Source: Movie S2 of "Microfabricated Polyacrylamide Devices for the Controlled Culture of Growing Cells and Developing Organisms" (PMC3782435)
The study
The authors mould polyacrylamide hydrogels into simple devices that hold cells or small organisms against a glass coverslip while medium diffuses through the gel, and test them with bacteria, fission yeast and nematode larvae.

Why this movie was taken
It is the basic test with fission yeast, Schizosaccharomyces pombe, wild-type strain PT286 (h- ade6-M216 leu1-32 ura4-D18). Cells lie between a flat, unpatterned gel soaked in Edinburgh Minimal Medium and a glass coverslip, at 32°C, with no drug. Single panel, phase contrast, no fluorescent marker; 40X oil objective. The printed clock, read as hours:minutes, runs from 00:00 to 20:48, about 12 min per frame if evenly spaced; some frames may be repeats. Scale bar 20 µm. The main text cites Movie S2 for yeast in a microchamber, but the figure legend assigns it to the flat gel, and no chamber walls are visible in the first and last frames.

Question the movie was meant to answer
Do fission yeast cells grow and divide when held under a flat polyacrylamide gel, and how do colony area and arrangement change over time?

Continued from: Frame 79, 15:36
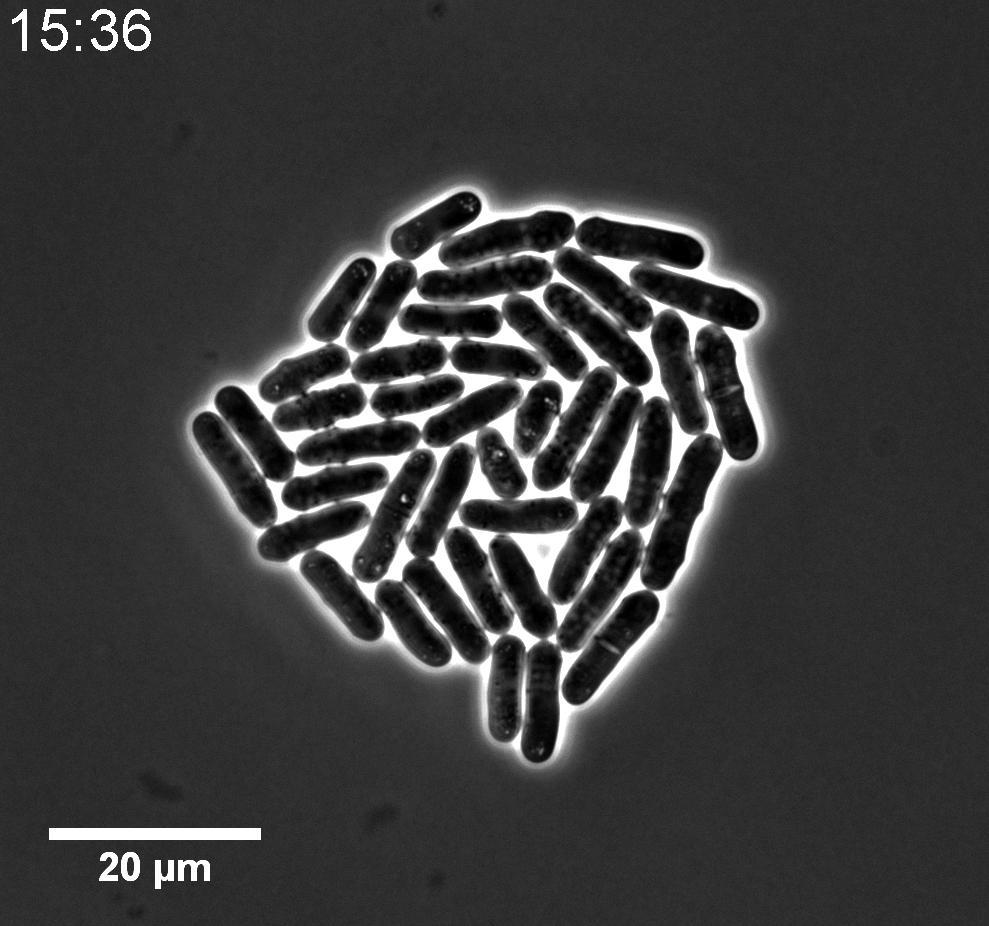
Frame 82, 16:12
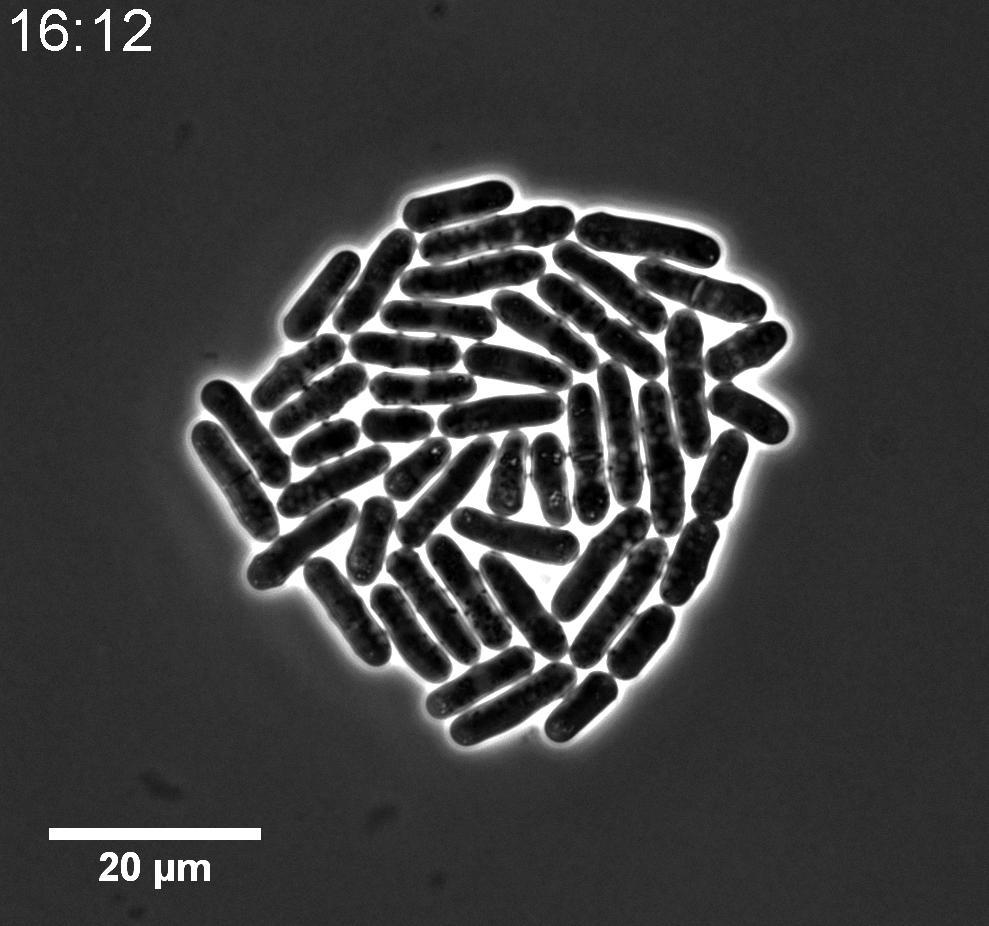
The lagging sister finally completes division, making recovery much the better reading: a faint midline at 15:48 becomes a clear septum by 16:00, and two near-normal daughters of about 7–8 µm lie apart by 16:12, roughly 10 h after her birth. She evidently restored both elongation and septation, though what had slowed her remains unknown. Her stubby nieces also lengthen to about 8–9 µm, still unseptated.

The sixth round gathers pace elsewhere. Both peripheral cells septated at 15:36 divide, followed by the 15 µm neighbour and two interior cells, one just notching apart. The count thus rises from 43 to about 49, and at least three more cells carry septa at roughly 12.5–13.5 µm. Interior division argues against nutrient shortage there.

The two cells at the colony's lower tip swing together, mainly after 16:00, and settle along its edge without dividing. Neighbours' growth probably levers them round while side-to-side contact keeps them parallel, making the colony outline rounder.

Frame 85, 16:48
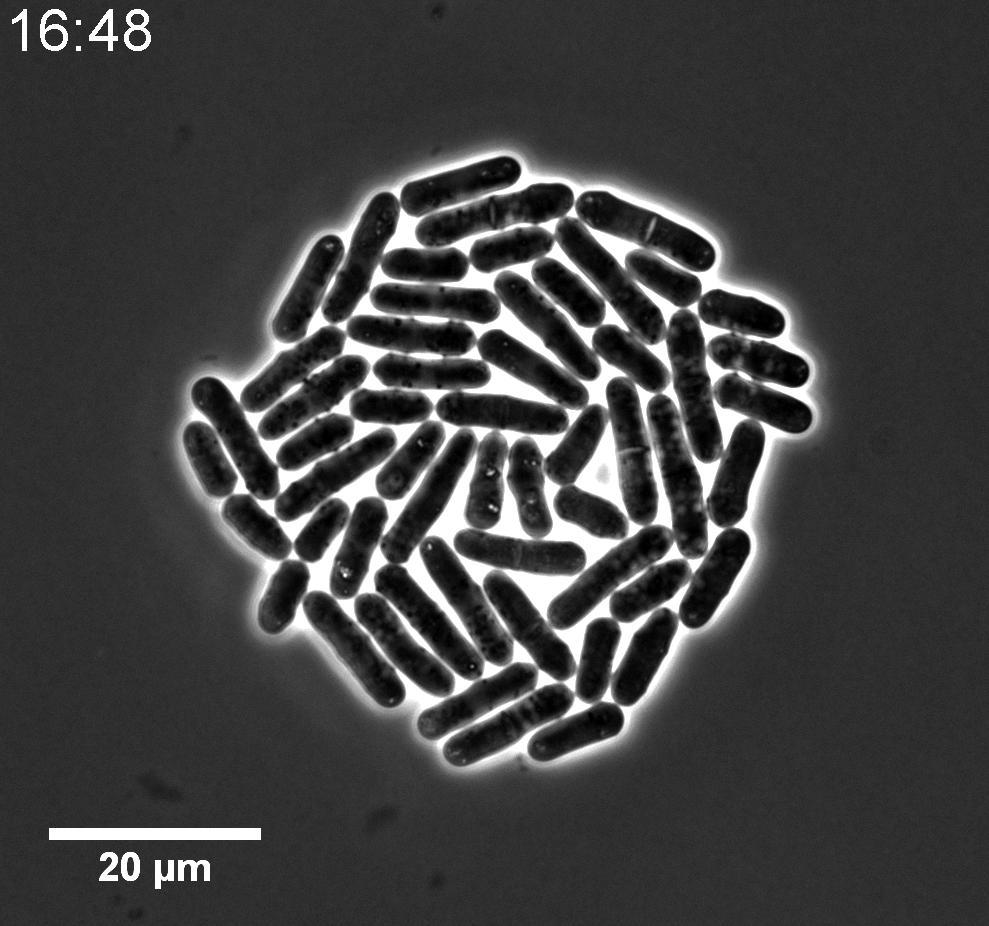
The colony's sixth round of cytokinesis reaches full pace, with six divisions raising the count from about 49 to 55. One septated cell at the upper right edge has split by 16:24, four more cells by 16:36 and one near the left edge by 16:48. An upper cell shows a clear septum only at 16:24 and has split 12 minutes later, so septation and wall digestion remain quick. Three more cells, about 14–15.5 µm long, now carry septa and others show faint midlines, so more divisions should follow.

The stubby nieces gain little, reaching about 9 µm unseptated, while bright inclusions become more conspicuous. Their recovery therefore looks incomplete, although focus may exaggerate the inclusions.

Central daughters swing apart around their shared new ends, opening a gap between neighbours. At the right edge, fresh daughters and neighbours rotate into a parallel rank, closing a notch. Turgor-driven separation and contact pushing probably combine here, so packing loosens in one place as it tightens in another.

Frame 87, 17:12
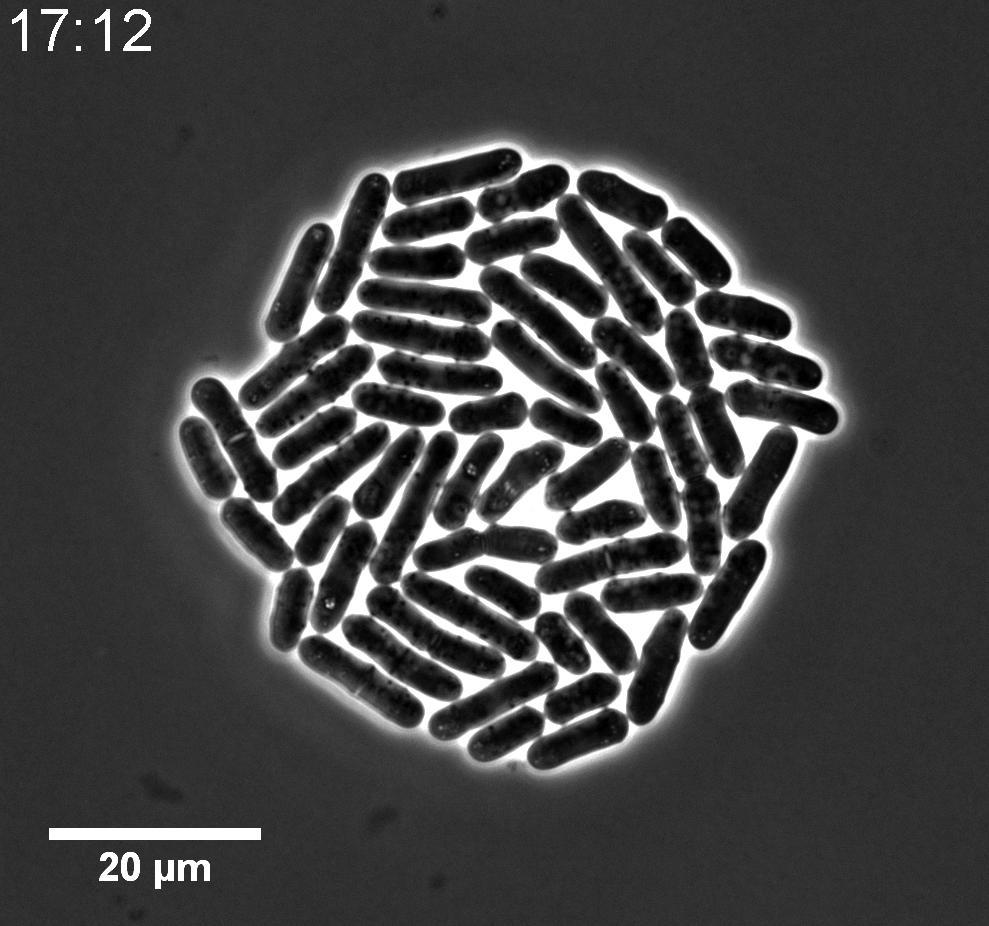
The colony's sixth round of cytokinesis accelerates, with nine divisions in 24 minutes raising the count from 55 to 64. The three cells septated at 16:48 have split by 17:00. Six others show clear septa at 17:00, and all have parted or notched deeply by 17:12, two pairs still touching at their new ends. Faint midlines thus become separating daughters within about 24 minutes, so septum assembly and digestion remain brisk even in the crowded centre. Three more cells now carry septa at about 12–14 µm, and others show faint midlines, so the burst is not over.

The stubby nieces lengthen only slightly, to about 9.5 µm, without septa. One looks tapered and uneven in width, which suggests its polarized growth is still imperfect.

The central gap opened earlier largely closes after 17:00, as new daughters pivot and the nieces tilt. Lower ranks also rotate together. Turgor-driven separation probably supplies much of this push, which contacts spread through the still largely single-layered colony.

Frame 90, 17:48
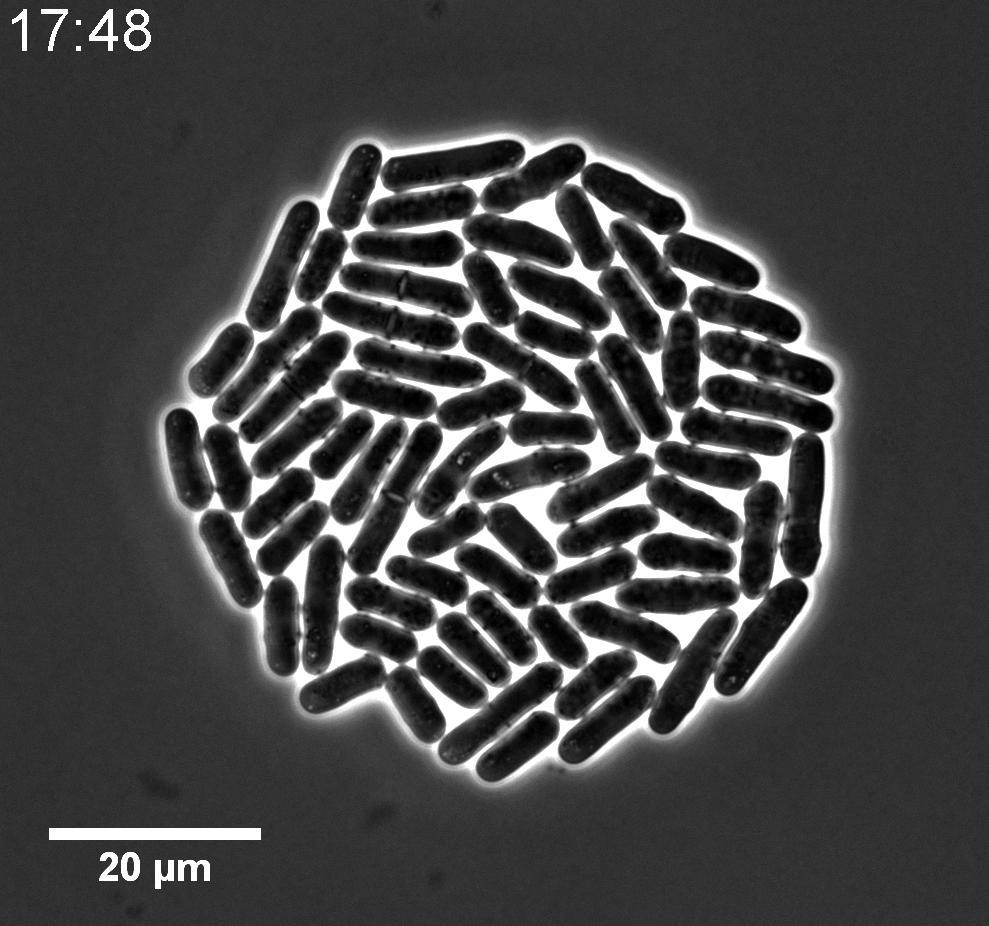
The colony sustains its sixth round of cytokinesis, with ten divisions raising the count from 64 to 74. Three cells part by 17:24, two more by 17:36 and five by 17:48. Several interior cells go from a clear septum to separate daughters within 12 minutes, whereas the septated lower-left edge cell takes about 36, hinging at its septum by 17:36 before its daughters part. Septum age or local resistance could explain the difference. Five more cells, about 12.5–15.5 µm long, carry clear septa, so crowding still has not stopped the cycle.

The stubby nieces lengthen to about 11 µm, still unseptated. They keep their bright inclusions, but resumed elongation supports recovery.

On the right, recent daughters rotate from steep angles into the neighbouring rank, most sharply after 17:36. Separation and growth behind them probably lever them round, while contacts hold them parallel. At the lower-left edge, the hinged daughters instead leave a notch.

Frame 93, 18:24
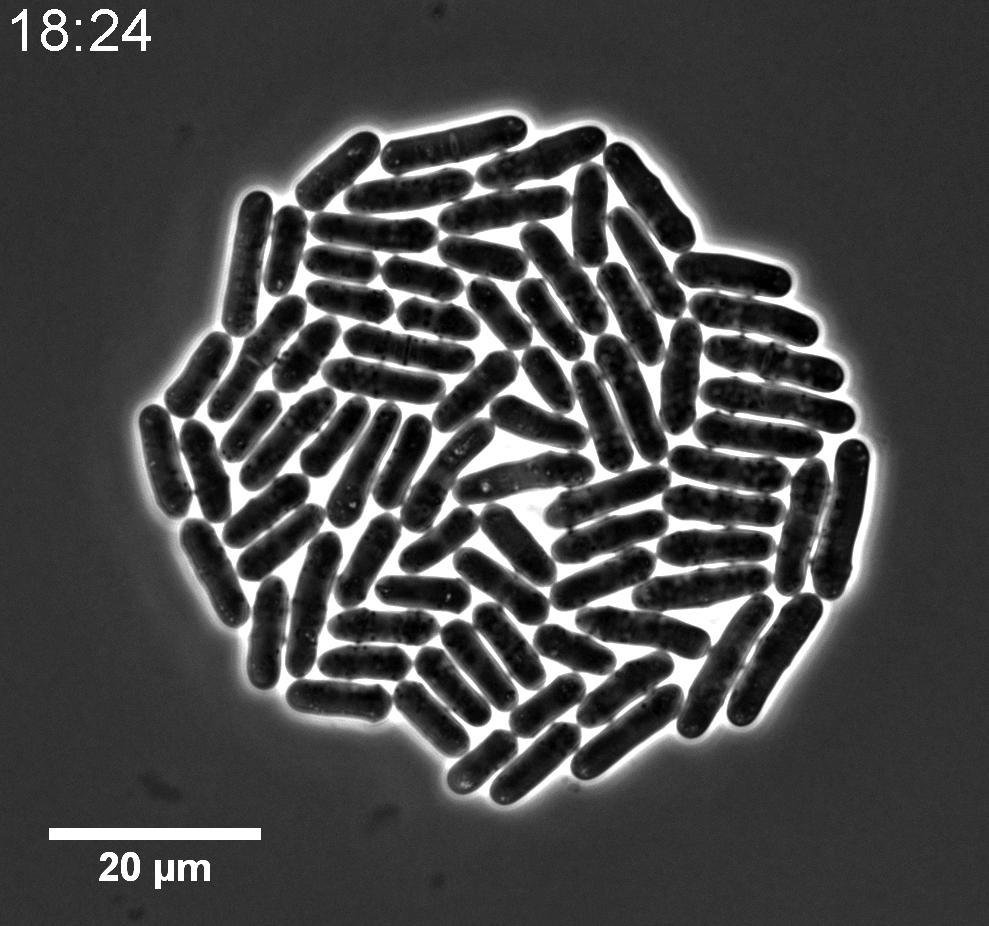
The colony's sixth round of cytokinesis is tapering off rather than stalling. Six divisions raise the count from 74 to 80, with three by 18:00, two by 18:12 and one by 18:24, and the colony has nearly doubled from 43 cells at 15:00. All five cells septated at 17:48 have split, and a lower-edge cell with a faint midline at 18:00 has separated by 18:24. Loosely shared timing explains the slowdown better than starvation: other cells keep elongating, and four, about 12–14 µm long, now carry septa, one well inside the colony.

The formerly stubby nieces reach about 13 µm, near normal division size, but show no clear septum. Their bright inclusions are less prominent, which supports recovery, although focus may contribute.

An upper interior cell flips its tilt between 18:00 and 18:12, aligning with its neighbours as the gap there closes. The right-hand rank becomes parallel and the lower-left notch fills, while diverging edge cells open another at the upper right. Pushing by growth and separation probably drives these shifts.

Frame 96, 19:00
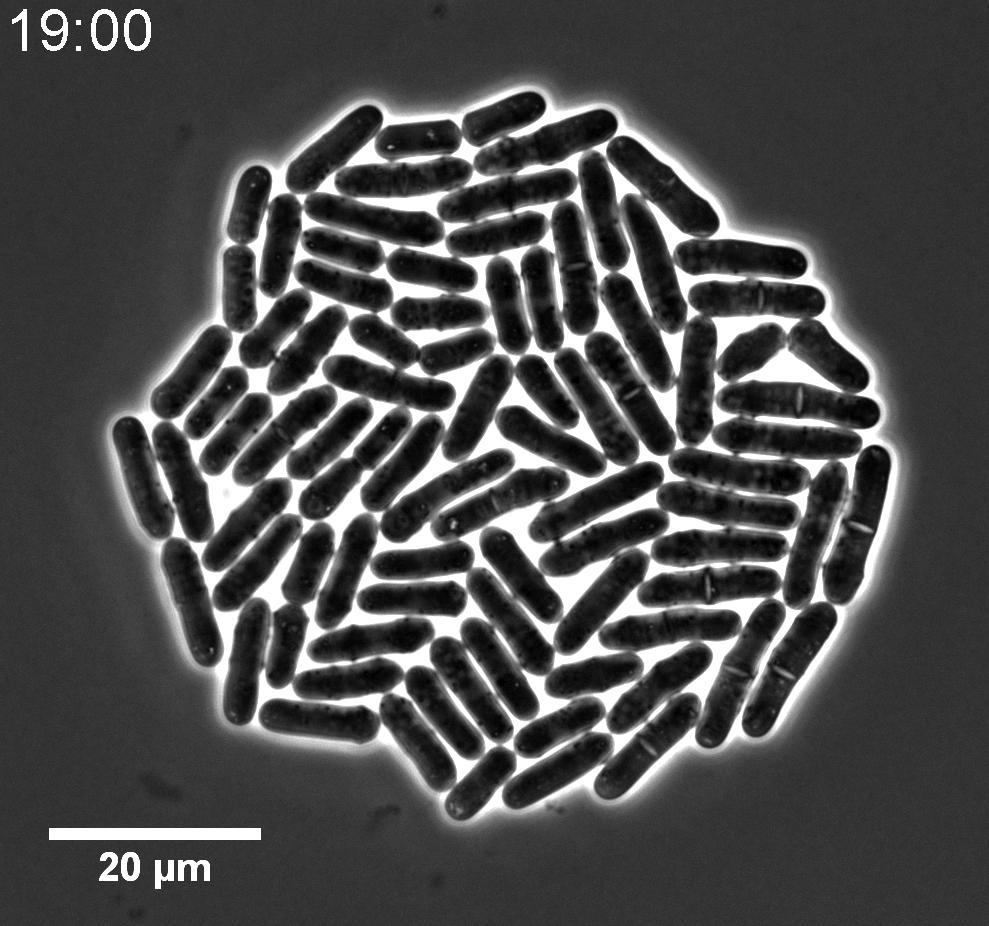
The colony picks up cytokinesis again, with seven divisions raising the count from about 80 to 87, so the earlier tapering was a brief lull. One cell splits by 18:36, two by 18:48 and four by 19:00. Two of the last four, one at the left edge and one at the lower left, first show clear septa at 18:48. Nine more cells, about 12–15 µm long, carry clear septa, mostly toward the right. A right-edge cell born around 16:00 divides by 18:48, a seventh division for its lineage, so this wave probably mixes sixth-round stragglers with early seventh-round cells.

The formerly stubby nieces reach about 14 µm. One shows a faint midline from 18:48 that is clearer by 19:00, probably a septum, but its bright inclusions persist.

On the right, fresh daughters hinge at their new ends by 18:48, prying a rank apart and leaving a triangular gap. Upper interior cells rotate more steadily into parallel, and the nieces come to lie side by side as the central gap narrows. Separation probably drives the abrupt move, and neighbours' growth the slower ones.

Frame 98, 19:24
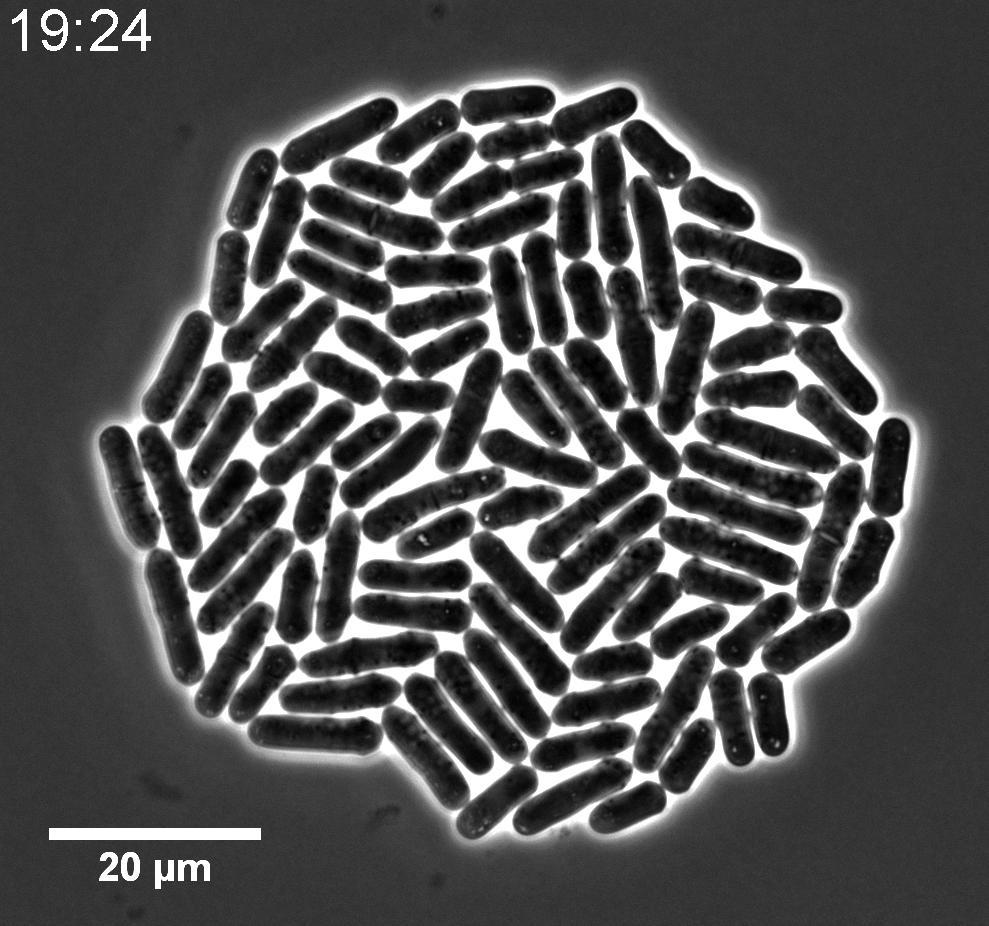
The colony enters its largest burst of cytokinesis so far, with about 17 divisions raising the count from 87 to 104. Ten cells part by 19:12 and seven more by 19:24. Three upper cells with clear septa at 19:12 are pairs 12 minutes later, so septum digestion stays quick. For the leading lineages this is the seventh round, about 2.5 h after the sixth-round peak, while the slow lineages trail behind and spread the burst out.

One formerly stubby niece divides by 19:12, about 6 h after birth, into two cells of roughly 8 µm. The bright inclusions end up mainly in one daughter. The other niece, about 14 µm, shows faint midline banding.

At the lower-right edge, two neighbouring mothers hinge almost together, splaying their daughters and leaving a notch. On the right, separating daughters pivot into the triangular gap and partly fill it.

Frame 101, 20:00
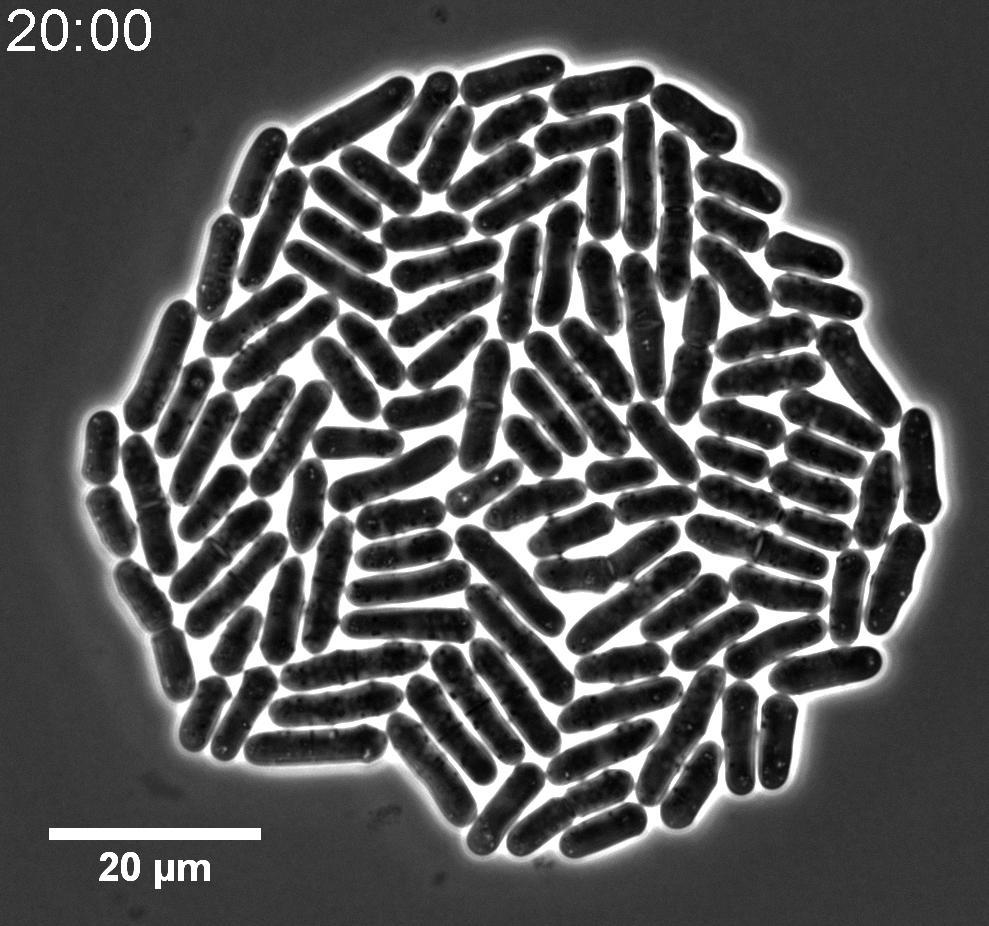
The colony continues its burst of cytokinesis, with about 14 divisions taking it from 104 to roughly 118 cells. One or two cells part by 19:36, several more by 19:48 and about eight by 20:00, a few of these still only deeply notched. Four parallel rods on the right, about 14 µm long, septate in sequence: the uppermost is septated at 19:36 and split by 19:48, the next two have split or notched by 20:00, and the fourth then carries a septum. They come from four different mothers that divided between 17:00 and 17:24, so similar birth times and a cycle of about 2.6–3 h explain the small lags without any signalling between neighbours. Several other cells, some interior, are septated, so the burst continues.

The second formerly stubby niece divides by 19:48, nearly 7 h after birth, so both recovered enough to divide. Most of her bright inclusions pass to one short daughter, as at her sister's division.

Separating daughters swing into the right-hand gap and shrink it, while two left-edge mothers divide along the rim. Growth and these pivots widen the colony from about 77 to 81 µm.

